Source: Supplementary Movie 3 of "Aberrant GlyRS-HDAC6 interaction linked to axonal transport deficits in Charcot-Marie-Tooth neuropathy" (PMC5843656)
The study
The authors culture dorsal root ganglion (sensory) neurons from postnatal day 12 mice, either wild type (Gars+/+) or carrying a disease mutation in glycyl-tRNA synthetase, and film cargo in their axons with or without tubastatin A, an inhibitor of the deacetylase HDAC6.

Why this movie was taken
It is the wild-type, solvent-control condition of the drug experiment (0.02% DMSO for 24 h, no inhibitor). Neurons grow in a microfluidic chamber that separates cell bodies from axons. Nerve growth factor tagged with a red-emitting quantum dot (QD655) was added to the axon compartment for 3 h, and unbound label was rinsed off. Bright spots, shown magenta here, report labelled NGF, carried in endosomes; the axons themselves are not labelled. Single panel, proximal axon segments, live imaging, ×100 objective. The methods state 1 frame per s for 2 min, but this file has 60 frames, so its exact timing is uncertain. No clock or scale bar is evident; which end faces the cell body is not stated.

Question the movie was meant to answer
How, if at all, do NGF-carrying spots move along wild-type axons in solvent alone?

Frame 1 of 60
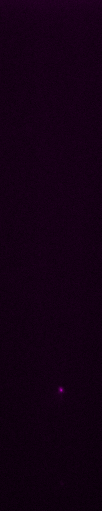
Sensory neurons depend on NGF captured far from their cell bodies, and this preparation isolates that long-distance supply line. In other work, NGF binds TrkA receptors at axon terminals, is internalised, and travels in signalling endosomes that dynein pulls along microtubules toward the soma, where the signal supports survival and gene expression. Axonal microtubules point their plus ends away from the soma, so dynein cargo runs retrogradely, and kinesins can oppose it with pauses or brief reversals. HDAC6 removes acetyl groups from α-tubulin, and acetylation is thought to favour motor engagement, which is why its inhibitor is being tested. These wild-type axons in solvent alone set the baseline for that comparison.

QD-NGF was given only to the axon compartment, so labelled endosomes in this proximal segment have most likely already been carried some distance. The segment holds very little cargo now: one distinct spot, probably a single endosome with one or a few quantum dots, and perhaps a much fainter one nearer the same end. The rest is at background, so the unlabelled axon's path cannot be seen. A single frame cannot tell a moving endosome from a paused one, or from label stuck outside the axon; displacement along a consistent track would support transport.

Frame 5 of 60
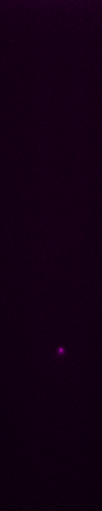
The axon is actively hauling its NGF cargo: the bright QD-NGF endosome advances at every step in one direction, with almost no sideways drift. That argues against label stuck outside the axon and against free diffusion, and supports motor-driven travel along a microtubule track. Because NGF entered only at the distal axon, this is probably dynein carrying it toward the soma, though the soma's side is not given.

The endosome's pace is uneven. It makes two moderate advances, nearly stalls between frames 3 and 4, then makes its longest advance into frame 5. Brief detachment of motors, opposing kinesin or a crowded stretch of axon could each cause such a stall. No reversal appears.

The fainter spot behind it also advances along the same line from frame 1 to frame 3, and a trace of it lies farther on in frame 4. It is probably a second endosome with a dim or blinking quantum dot in the same axon. Its step into frame 4, while the bright one nearly stalls, makes uneven frame timing a poor explanation for the stall, although the frame 4 trace is very faint.

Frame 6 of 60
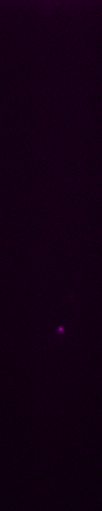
The dynein-type run continues: the NGF endosome takes another long stride along the same line, with almost no sideways drift and no reversal. It covers several times its own apparent width in one frame interval, so the near-stall before frame 5 was brief and the motors have stayed engaged since. A team of dyneins sharing the load could explain this, because the cargo stays attached when one motor lets go, but motor number cannot be seen here.

If the spot is near the diffraction limit, the step is probably one to two micrometres. At one frame per second, that would fit the roughly micrometre-per-second speeds reported for QD-NGF in other cultured DRG axons [PMC5172536]. Without a scale bar or certain timing, this is only a plausibility check.

The endosome stays compact and similarly bright, with no sign of splitting or losing its label. The follower is barely above background, but its trace lies on the same line and farther along than in frame 4, as expected if it too is being carried.

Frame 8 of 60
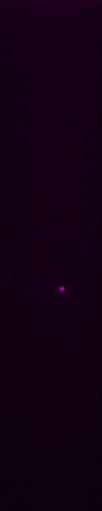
The motors keep pulling the NGF endosome the same way, but more slowly: its advance into frame 8 is about two-thirds of its advance into frame 7. It neither stops nor reverses, and it stays on nearly the same straight line. The run therefore looks processive but varies in speed. Opposing kinesin, local crowding or a short dwell within the interval could each slow it. Fewer dyneins is a weaker explanation, because endosome speed was not a reliable measure of motor number in other DRG axons [PMC4674899]. Uneven frame timing remains possible for this step.

The endosome is brighter in frame 8. Quantum-dot blinking, better focus or less motion smear explains this more readily than added NGF, since no second labelled spot is seen merging with it.

The faint spot shows again in frame 7, well behind and farther along the same path than in frame 6, then is lost. Its repeated advances, at an average pace close to the bright endosome's since frame 1, support a second, dim or blinking cargo moving in the same axon.

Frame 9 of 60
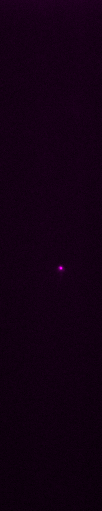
Dynein, the likely motor here, keeps the NGF endosome in its run: in one frame interval the endosome advances about four times its apparent width, in the same direction and with only a slight sideways shift. The slower step into frame 8 was therefore not the start of a pause. Continued travel on nearly the same line suggests that the motors remain engaged with a fairly straight microtubule track, although neither motors nor track is labelled.

The spot brightens again yet stays compact, and no separate labelled endosome joins it, so blinking or better focus remains likelier than added NGF. A faint tail behind it has been present since frame 1 and did not shrink when the endosome nearly stalled in frame 4, so it is probably optical rather than a stretched endosome or a trace of travel. No distinct follower is resolved.

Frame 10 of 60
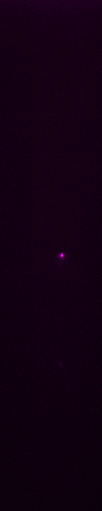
Motor-driven transport, probably by dynein, carries the NGF endosome on in the same direction, but its advance is only about three-fifths of the previous one, with slight sideways drift. Since frame 7 it has gone slower, faster and slower again without stopping, so its pace fluctuates within a run. Brief dwells, local drag or opposing kinesin could each cause that, and uneven frame timing remains possible.

The endosome stays compact and similarly bright. Its faint tail keeps the same side and strength although the step is shorter, which argues against blur from travel.

The faint spot reappears far behind, nearly on the same line and farther along than in frame 7. It has now moved on at each sighting, which strengthens the case for a second, dim or blinking cargo travelling in the same axon, though what it did while dark is unknown.

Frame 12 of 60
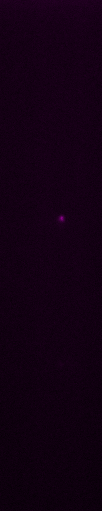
The NGF endosome stays in its probable dynein-driven run but slows somewhat, with its advance into frame 12 about four-fifths of its advance into frame 11. Both steps keep the same direction and almost the same straight line. Such a modest change needs no motor detachment; local drag, a short dwell or uneven frame timing could each cause it.

The endosome is dimmer and broader in both frames, then brightens slightly. The broadening suggests it has moved out of the focal plane, perhaps as its track rises or falls within the axon, although quantum-dot blinking could add to the dimming. Losing NGF is a weaker explanation because no separate fragment appears.

The faint spot is in the same place in frames 10 and 12, while the bright endosome moves well ahead. After its earlier advances along this line, this looks like a following cargo that has paused, rather than label stuck outside the axon. A pause while its neighbour runs suggests that each endosome's transport is set individually.

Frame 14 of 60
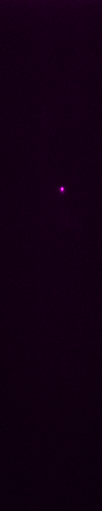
The probable dynein run falters here: the NGF endosome makes one long advance into frame 13, then covers only about one-sixth of that distance into frame 14. It keeps the same direction and line, so this is a near-stall without a visible reversal, like the one between frames 3 and 4. Motors may have briefly detached or met opposing kinesin, or the endosome may have reached an obstacle or microtubule end. A stop within the interval and steady slow travel would look the same, and uneven frame timing could mimic either.

The endosome also becomes compact and much brighter, which supports the earlier idea that it had drifted out of focus rather than lost NGF. It brightens before the recorded near-stall; cargo that had already stopped just before that exposure would also look sharper, and blinking may add to it.

The faint trailing cargo stays in place through frame 13 and is barely visible there in frame 14. Its pause has now lasted at least four frame intervals, longer than any of the bright endosome's.

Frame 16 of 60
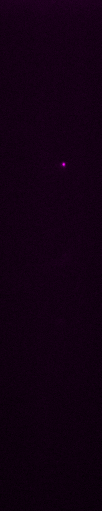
The NGF endosome is travelling again after its near-stall, with two similar advances of roughly three times its apparent width, in the same direction and on nearly the same line. The interruption therefore lasted about one frame interval. A quick restart without a visible reversal fits a brief motor detachment or a local obstacle that dynein, the probable motor, overcame or bypassed. A sustained tug-of-war with kinesin or a lasting block at a microtubule end is less likely, though a fast switch to a neighbouring microtubule remains possible, and uneven frame timing could still mimic the stall.

The endosome dims sharply in frame 15 and partly recovers in frame 16 at almost the same pace, so brightness does not simply follow speed. Blinking or a small focus change explains this better than NGF loss.

The dim trailing cargo probably leaves its pause as well: a faint spot on the same line lies well ahead of its resting place in frame 15, more than two leader steps on, and farther again in frame 16. Resumed travel would confirm paused cargo rather than stuck label, but both sightings are near background. A diffuse patch beside the path in frame 16 is probably out-of-focus label.

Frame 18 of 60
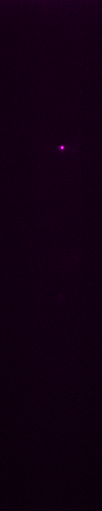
The NGF endosome's probable dynein run halts almost completely here: after advancing three to four times its apparent width into frame 17, it moves only a small fraction of that width into frame 18. It does not visibly reverse, so this resembles the near-stalls into frames 4 and 14, and transport now looks like long runs broken by short pauses. Similar stop-and-go motion with variable pauses is reported for NGF in other DRG axons [PMC4735336]. Motor detachment with the cargo still tethered, balanced dynein and kinesin forces, or a local obstacle could each hold it.

The endosome brightens in frame 17, before the recorded stall, as it did in frame 13. Cargo that stopped just before the exposure would look sharper and brighter, although focus and blinking remain possible.

The dim trailing cargo has meanwhile moved on along the same line since frame 16, by more than the bright endosome's net advance over the same two intervals. It is probably still running while the leader pauses, though it is not visible in frame 17 to show this step by step.

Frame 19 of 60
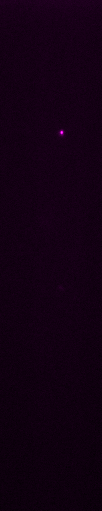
The NGF endosome's probable dynein motors are hauling again: after the near-stall into frame 18, it advances about four times its apparent width in the same direction and on nearly the same line. Like the earlier interruptions, this pause lasted only about one frame interval. Such a quick return to full stride, with no visible reversal, fits brief motor detachment while other motors or tethers hold the cargo near its track, or a small obstacle soon passed. A prolonged tug-of-war with kinesin is less likely.

The dim cargo far behind also moves farther along the path than in frame 18, by roughly two-thirds of the bright endosome's advance. Its sightings since frame 15 form an orderly forward series that starts from the place where a dim spot rested in frames 10 to 14. The simplest reading is one dim endosome in the same axon that ran, paused for several frame intervals and ran again, although its dark gaps leave some doubt about identity.

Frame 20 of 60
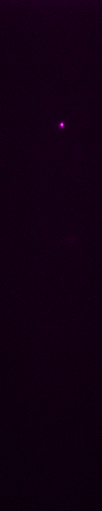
The probable dynein run continues without a second stall, but more slowly: the NGF endosome advances about two times its apparent width, roughly half its previous step, in the same direction with almost no sideways drift. This partial slowing resembles the one into frame 8 more than the near-stalls, so changing drag or opposing force fits better than complete motor detachment. A short dwell within the interval would look the same. The endosome is similarly bright.

The dim trailing cargo has faded almost to background, but a trace lies on the same line, a little ahead of its frame 19 position. It therefore seems to keep moving at a steady, modest pace, and its dimming fits blinking. A separate diffuse patch appears farther along and to one side of the path. It is much broader than the dim cargo and would need a jump about six times the bright endosome's step, so it is probably out-of-focus label outside this track, perhaps in a neighbouring axon.

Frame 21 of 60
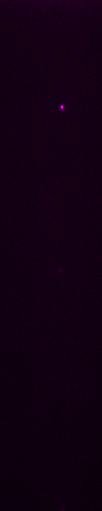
The motors, probably dynein, return the NGF endosome to a long stride: it advances about four times its apparent width, more than twice the previous step, with almost no sideways drift. The slower step was therefore a passing drop in pace, as expected if local drag or opposing force fluctuates while cargo stays engaged. The endosome is slightly dimmer, which fits blinking or more blur during faster travel better than NGF loss.

The dim trailing cargo is compact and clear again, another small step along the path. It has advanced by nearly equal amounts in each of the last three intervals while the bright endosome's step first halved and then doubled. The two cargoes therefore vary in pace independently, which frame timing alone cannot explain.

Another faint signal, aligned with this path, appears at the trailing edge of the field. It may be NGF cargo arriving from the distal axon, but its movement has yet to be seen.

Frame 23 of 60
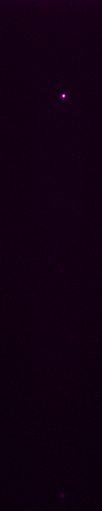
The axon now seems to be delivering another NGF cargo while the leading endosome slows. The leader, probably still pulled by dynein, makes two short advances of about one and a half times its apparent width each, well under half its previous stride, with no stop or visible reversal. Two slow steps in a row suggest a more lasting change in opposing force or local drag, though brief dwells would look the same. It brightens and sharpens, as less motion blur would predict, but focus or blinking could contribute.

The faint signal at the trailing edge, still cut by the field's border in frame 22, enters clearly in frame 23, moving the same way by about two and a half times the leader's step. Because both share that interval, frame timing alone cannot explain the leader's slower pace; the cause is probably local to each cargo.

The dim middle cargo, which had been advancing steadily, stays in place from frame 21 to frame 23. It has probably paused again, so long pauses seem to be part of how this endosome travels.

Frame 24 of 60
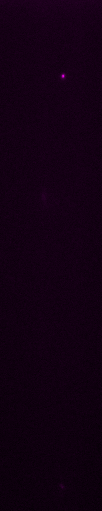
The leading NGF cargo and the newcomer now swap pace, so the axon appears to regulate each one separately. The leading endosome, probably dynein-driven, returns to a long stride of about four to five times its apparent width, on nearly the same line. The newcomer behind it keeps the same direction but covers less than half that distance, after outpacing the leader in the previous interval. Opposite changes within one shared interval cannot come from frame timing alone. Motor engagement, opposing kinesin or local drag acting on each cargo fits better, although brief dwells would look the same.

The leader dims as it speeds up, consistent with motion blur; blinking may contribute. The newcomer's continued advance supports transport over stuck label, and its alignment suggests the same axon without proving it.

A diffuse patch appears well to one side of this path, possibly out-of-focus cargo in a neighbouring axon, while the paused middle cargo is no longer distinguishable.

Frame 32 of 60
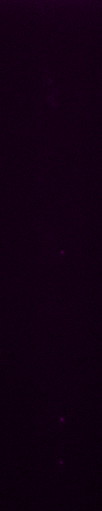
The axon now moves several NGF cargoes along what looks like one shared route. The leader, probably still dynein-driven, keeps mostly long strides through frame 28 and is gone in frame 29. One more such stride would take it to the edge of the field, so it most likely left toward the presumed soma side, though blinking cannot be excluded.

The newcomer from frame 23 stalls into frame 25 while the leader makes a full stride, again pointing to control of individual cargoes. It creeps until frame 30, then speeds up severalfold without visible reversal. This might reflect renewed dynein engagement or escape from local drag. Another cargo enters at the trailing edge by frame 30 and advances at nearly the newcomer's pace into frame 32, close to the leader's full stride. Similar peak speeds would fit a common motor, with pauses creating most of the differences between cargoes.

The dim middle cargo hardly moves through frame 29, then lies farther along by frame 31 and edges on into frame 32. Its second long pause therefore ends in slow onward travel, which supports a transported endosome rather than stuck label.

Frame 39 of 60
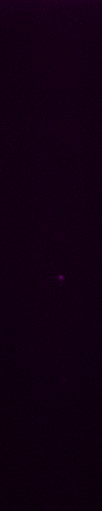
The axon's two trailing NGF cargoes converge, then separate again, both still moving in the presumed soma direction. The front one's burst fades into a short step at frame 33 while the rear one, with a step over three times as long, closes in. In frame 34 they form one elongated signal with the dimmer part already ahead, and in frame 35 two spots reappear. The rear cargo, the dimmer one before they meet, has therefore probably overtaken, perhaps on a neighbouring microtubule. Steady paces agree: one cargo keeps long strides throughout while the other slows to a halt. Their brightness swaps by frame 35, so blinking leaves some doubt, and nothing shows that the endosomes fused.

The front cargo then runs rapidly to frame 37 and slows over two shorter steps without reversing. The other stays almost where it was in frame 35 through frame 38, a pause, then a dim trace lies farther on in frame 39. Pauses still seem to strike individual cargoes rather than the whole axon.

The dim middle cargo reappears farther along the line in frames 35 and 39, so its slow travel continues.

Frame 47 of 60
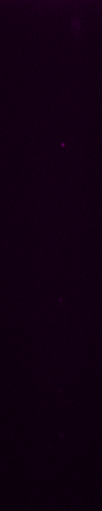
The axon is now carrying a convoy of at least five NGF cargoes, seen together in frame 46, and their net travel is toward the presumed soma side. The leader barely advances into frame 40, builds to full strides into frames 43 and 44, almost stalls into 45, strides again into 46 and slows by 47. The cargo that had paused follows unevenly and also halts into 45, while others behind keep moving. A newcomer moves fast through frame 44, appears slightly farther back in 46 than in 45, and stays put into 47. That could be a brief reversal, as when kinesin wins momentarily, but the dim spot in 45 may be a different, blinking cargo. Separate control would fit differences in dynein engagement or local drag on each endosome. Later arrivals blink too much to match reliably.

The leader overtakes the slow dim cargo between frames 42 and 43. That cargo stays in almost the same place from frame 39 to 43, ahead of the leader at first and behind it afterwards, then edges forward to 46. Passing makes splitting unlikely and suggests parallel tracks, perhaps neighbouring microtubules. More cargo now reaches this segment than at the start, although arrivals at the distal axon may simply be uneven.

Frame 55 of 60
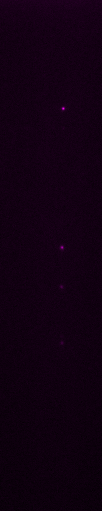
The axon's NGF convoy slows from the front while cargo behind closes in. The leader drops from moderate steps to near-stops into frames 50 and 51, then creeps. The second bright cargo travels until frame 52, then all but halts. The third, nearly stopped through frame 48, bursts forward until frame 51, then slows to a creep behind it. Farther back, a bright spot makes long steps into frames 54 and 55, so uneven frame timing cannot explain the slowdown ahead. It rapidly closes on a dimmer, slower cargo just ahead of it.

The third cargo's burst fits renewed dynein engagement, if blinking has not confused its identity. Three cargoes slowing close together in time slightly weakens my view that pauses strike individuals only; local crowding or a shared change in motor activity is possible, but their staggered onsets still favour separate control. The slow leader and second bright cargo look brighter, as less motion blur would predict, though blinking may contribute.

The dim cargo that the leader overtook seems to reappear behind it, edging forward and narrowing the gap. No sustained reversal appears.

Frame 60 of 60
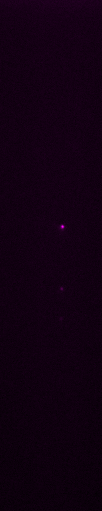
The axon's NGF convoy speeds up again, so the slowdown at frame 55 was temporary. The leader resumes steady advances into frames 56 and 57, then vanishes in frame 58 too far from the segment's end to have left in one ordinary stride. A faint compact spot farther ahead on the same line in frame 59 is probably the same endosome, so blinking or loss of focus is likelier than exit.

The third bright cargo runs up behind the nearly stalled second one, and they form an elongated signal in frame 59. A single compact, brighter spot then makes a long step into frame 60, and no label stays behind. Two endosomes may be travelling together, perhaps tethered or fused, but overlap, or one blinking off as the other brightens, would look the same.

Farther back, the bright rear cargo passes the dimmer one between frames 55 and 56 and pulls ahead, keeping its brightness, which supports overtaking, perhaps on a neighbouring microtubule. It almost stops into frame 59 while the merged pair moves, then leaps ahead, again favouring separate motor control over an axon-wide block.

Across the movie, these wild-type axons in solvent carry NGF in one direction, probably by dynein toward the soma, with pauses and variable speed but no sustained reversal.

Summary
Sensory neurons depend on NGF captured at distal axons. In other work, NGF bound to TrkA enters signalling endosomes that dynein pulls along microtubules to the soma. Here one bright QD-NGF endosome runs along a nearly straight path through frame 28, covering similar distances in frames 1–10 and 10–19. Brief near-stalls (frames 4, 14, 18) interrupt its long strides, then it disappears in frame 29, probably leaving the field. A dim cargo follows the same line from frame 1, with much longer pauses (frames 10–14 and about 21–29) between advances. Another enters clearly by frame 23, creeps, then speeds up after frame 30, and a further one is visible by frame 30. These two converge and separate in frames 33–35, probably by overtaking. At least five share the route by frame 46. Several slow near frame 55, then transport resumes, and frame 60 still shows three aligned spots. Motors that intermittently engage or meet drag probably explain this stop-and-go movement, but motors, microtubules and axon outlines are unlabelled, and blinking breaks some tracks.

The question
The movie answers this partly. NGF spots clearly move: they travel in one direction along a shared, nearly straight line, with variable speed, pauses from one to several frame intervals, and no sustained reversal; one possible short backward step (frames 45–46) may be a blinking neighbour. Frames 1–28 show this best in one bright endosome, and frames 23–60 repeat it in later cargoes. Because NGF was supplied only to distal axons, the direction is probably retrograde, toward the soma, although the soma's side is not given. Stop-and-go retrograde NGF transport is also reported in other DRG cultures [PMC4735336]. True speeds and pause durations cannot be stated without a scale bar and certain timing. A few cargoes on perhaps one axon cannot represent all wild-type axons. This movie alone cannot show whether DMSO, the mutation or tubastatin A changes transport.

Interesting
1. Neighbouring cargoes change pace independently: the dim one pauses in frames 10–14 while the bright one mostly runs on, two others swap fast and slow steps in frames 23–24, one stalls while another strides into frame 25, and this recurs in frame 59. Motor engagement or drag may be set cargo by cargo. I am fairly confident of the independence, but not its cause. Timestamped imaging with labelled dynein and microtubules could test it.

2. Faster cargoes seem to pass slower ones on the same line (frames 33–35, 42–43 and 55–56), while two later become one signal that moves on (frames 59–60). Parallel microtubules could allow passing; the joined pair could be tethered, fused or merely overlapping. My confidence is moderate for passing, because the last two cases keep their bright and dim identities, and low for joining. Two-colour QD-NGF with super-resolution tracking and a membrane marker could separate them.

3. Cargo arrives unevenly: one bright and one dim spot at first, then a convoy of at least five by frame 46. Bursts of distal uptake or release from pauses could cause this. I am moderately sure of the clustering, but one short movie may show chance. Longer recordings of distal and proximal segments, tested against random arrival, would help.

